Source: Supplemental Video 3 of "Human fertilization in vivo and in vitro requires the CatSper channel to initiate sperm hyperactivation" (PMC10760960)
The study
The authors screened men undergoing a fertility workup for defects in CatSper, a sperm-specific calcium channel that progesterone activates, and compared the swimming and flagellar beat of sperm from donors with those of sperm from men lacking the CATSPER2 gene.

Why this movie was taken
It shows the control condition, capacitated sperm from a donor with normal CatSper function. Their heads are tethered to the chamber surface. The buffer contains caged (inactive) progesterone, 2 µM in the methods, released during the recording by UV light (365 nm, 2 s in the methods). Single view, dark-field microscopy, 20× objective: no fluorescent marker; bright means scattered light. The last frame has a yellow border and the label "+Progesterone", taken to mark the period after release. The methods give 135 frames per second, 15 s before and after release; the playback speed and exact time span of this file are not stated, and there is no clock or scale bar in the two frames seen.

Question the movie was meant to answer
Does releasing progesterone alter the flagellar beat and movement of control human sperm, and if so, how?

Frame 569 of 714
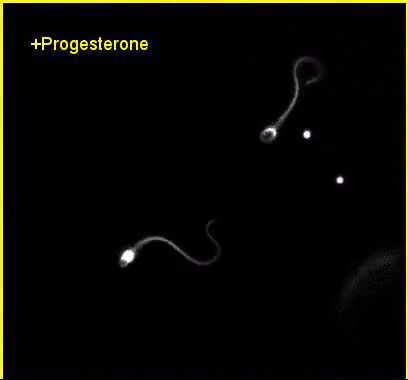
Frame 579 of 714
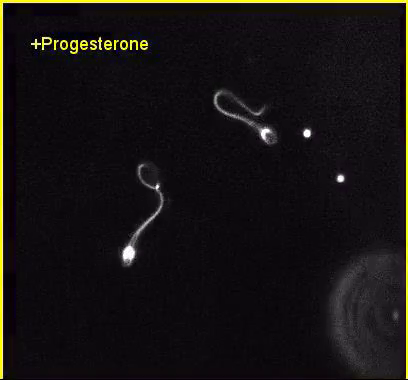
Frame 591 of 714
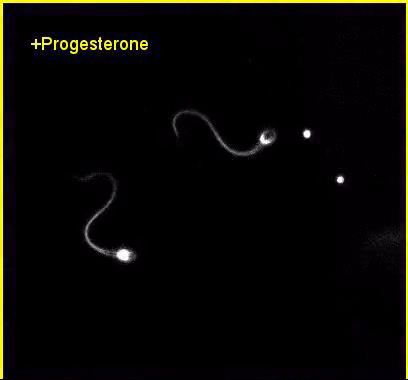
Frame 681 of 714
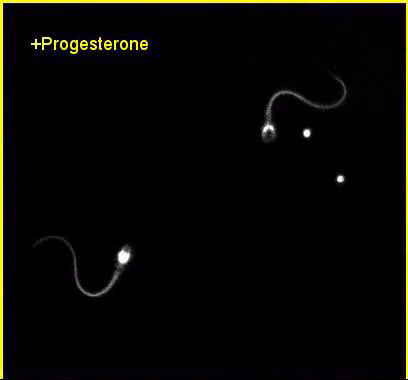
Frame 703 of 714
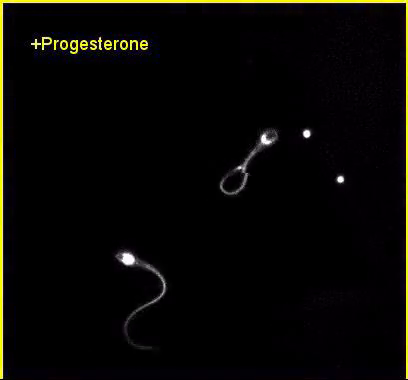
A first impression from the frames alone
A tethered sperm rolls over, reverses its turning and keeps a mirrored asymmetry. The lower cell turned clockwise as viewed before about frames 507-517 and counterclockwise afterwards, at a similar pace and with its average curvature inverted. Around the switch its tail folds on itself with intense scatter at the far fold (509), and the head narrows and then shows a sharper outline with a dark front. The simplest reading is one preserved axonemal asymmetry seen from the cell's other face. Turning sense in a tethered assay would then report which face meets the glass, not the sign of the calcium response. The roll follows the rise in out-of-plane folding, so a link with progesterone is possible, but this is one event in one cell.

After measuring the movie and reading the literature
A stuck human sperm flips and turns backwards
One human sperm stuck to glass by its head reversed its turning within about two tail beats, kept its speed and afterwards beat in mirror image, most likely because it rolled onto its other face, as already filmed in mouse sperm.

A sperm fixed to glass by its head turns around that point because its tail beat is asymmetrical. The decisive test here, seeing which face of the head is up, cannot be run: the head is saturated and unmarked, and averaged head images gave no reliable answer. What follows is one event in one of two control cells.

The two control cells turn in opposite senses from the start. The lower one turns clockwise until about frame 506, then counterclockwise at nearly the same speed, -4.65 against +4.82 degrees per frame. The upper cell and the debris continue undisturbed, so this is no cut or image flip.

The tail changes sides. Its mean bend goes from +16 to +20 degrees to about -15 to -16. Maps of tail position before and after correlate 0.72-0.79 directly but 0.93-0.97 once mirrored. The lower map is the mirror image of the upper cell's before the event and matches it directly afterwards. At frames 511-515 the bright head core is the most elongated of the whole record at thresholds from 100 to 200, and its area and front-cap brightness then stay raised. I infer that the head passed edge-on and landed on its other face, with probability about 0.85. Against this, the narrowing is modest, the elongation vanishes at a low threshold, and the other heads reach similar elongation without reversing. A switch of bias inside the axoneme predicts the same mirrored tail and is the main rival.

The bright tail fold the first reader tied to the event is real but not specific: frames 485 and 497 show similar folds without reversal. Folds are nearly absent before release, appear afterwards in two of two control cells, and are absent in the one CATSPER2-deficient cell, which never reverses. Yet the other exposed control cell did not flip either. Whether progesterone caused the flip is untested.

The text passages, Figures 5 to 8 and Supplementary Figure 8 of the source paper report beat and turning speed but no reversal or roll. The phenomenon itself is known: Babcock and colleagues filmed a tethered mouse sperm that rolled from one cheek to the other and reversed its spin, and drew the same conclusion. A human study with this assay states that tethering prevents rolling; if this is a roll, it is an exception. What remains new is one probable human example, and the caution that a signed turning or asymmetry measure would change sign at such a flip.

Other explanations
1. The axoneme switched its bias without a roll (about 0.12). For: it predicts the same reversal and the same mirrored tail map, and the head face is unverified. Against: transient head elongation and a lasting head change at the same frames, equal speed on both sides.
2. Tilt or brief detachment and re-tethering without a roll (about 0.03). It could explain the head's changed look, but alone would not mirror the bend. Loosening may accompany a roll, as proposed in mouse.
3. Splice, image flip or aliasing (<0.01): excluded.
4. Progesterone as the cause (separate question, untested). For: bright tail folds on the lower cell go from 0-2% of frames before release to 9-20% from 241 to 490, on the upper cell from 0 to 6-9%, and stay at 0 in the 1 deficient cell. Against: the upper control cell was also exposed and did not flip; 1 event long after the label; pre-release record shorter than post-release (240 against 474 frames); bright spots are an indirect sign of out-of-plane bending; mouse flips occurred without stimulus.

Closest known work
Nearest: PMC4354980 (Babcock et al. 2014, opened). Same phenomenon in mouse: Fig. 4G and Additional file 2 show a tethered sperm spinning CCW in right-cheek orientation that abruptly rolls to left-cheek and spins CW, with apparent brief release from attachment. They conclude that orientation sets the asymmetry bias and spin direction, and propose that in human sperm the face is obscured by the symmetrical head. What is left as new: one human example, after progesterone, with quantitative mirrored tail maps; the face is inferred here, whereas they could see it.
PMC5680276 (passages opened): same human assay with caged progesterone; states that tethering prevents rolling. This event would be an exception, if it is a roll.
PMC8249298 (passages opened): free human sperm roll in one direction; signed curvature inverts when viewed from the other side.
PMC10729817 (passages opened): free human sperm; warns that 2D imaging cannot give rotation direction.
PMC8387022 and PMC11809349 (keyword passages only): rolling in bovine sperm and in models; less close. Bukatin et al. 2015 and Schiffer et al. 2020 were seen only as citations, not opened.

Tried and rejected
A first tracker with a drifting centre lost the lower head; replaced by a fixed window. Mirror test of averaged head images: against a clean reading, since windows before the event already disagree (1-120 against 401-500: 0.983 direct, 0.992 mirrored), and 1-120 against 519-610 favours direct over mirrored (0.983 against 0.967). Elongation at low thresholds (40, and 60) is not unique; width alone is not a strong marker. Bright folds as a marker of the roll: rejected, they occur without reversal. Frames were not converted to seconds: at 135 fps the control beat peaks (0.17-0.22 cycles/frame) would be about 23-29 Hz against 6-15 Hz in Supplementary Fig. 8, so the file is probably subsampled. The deficient cell's beat peak is at the decoding limit and was not used.

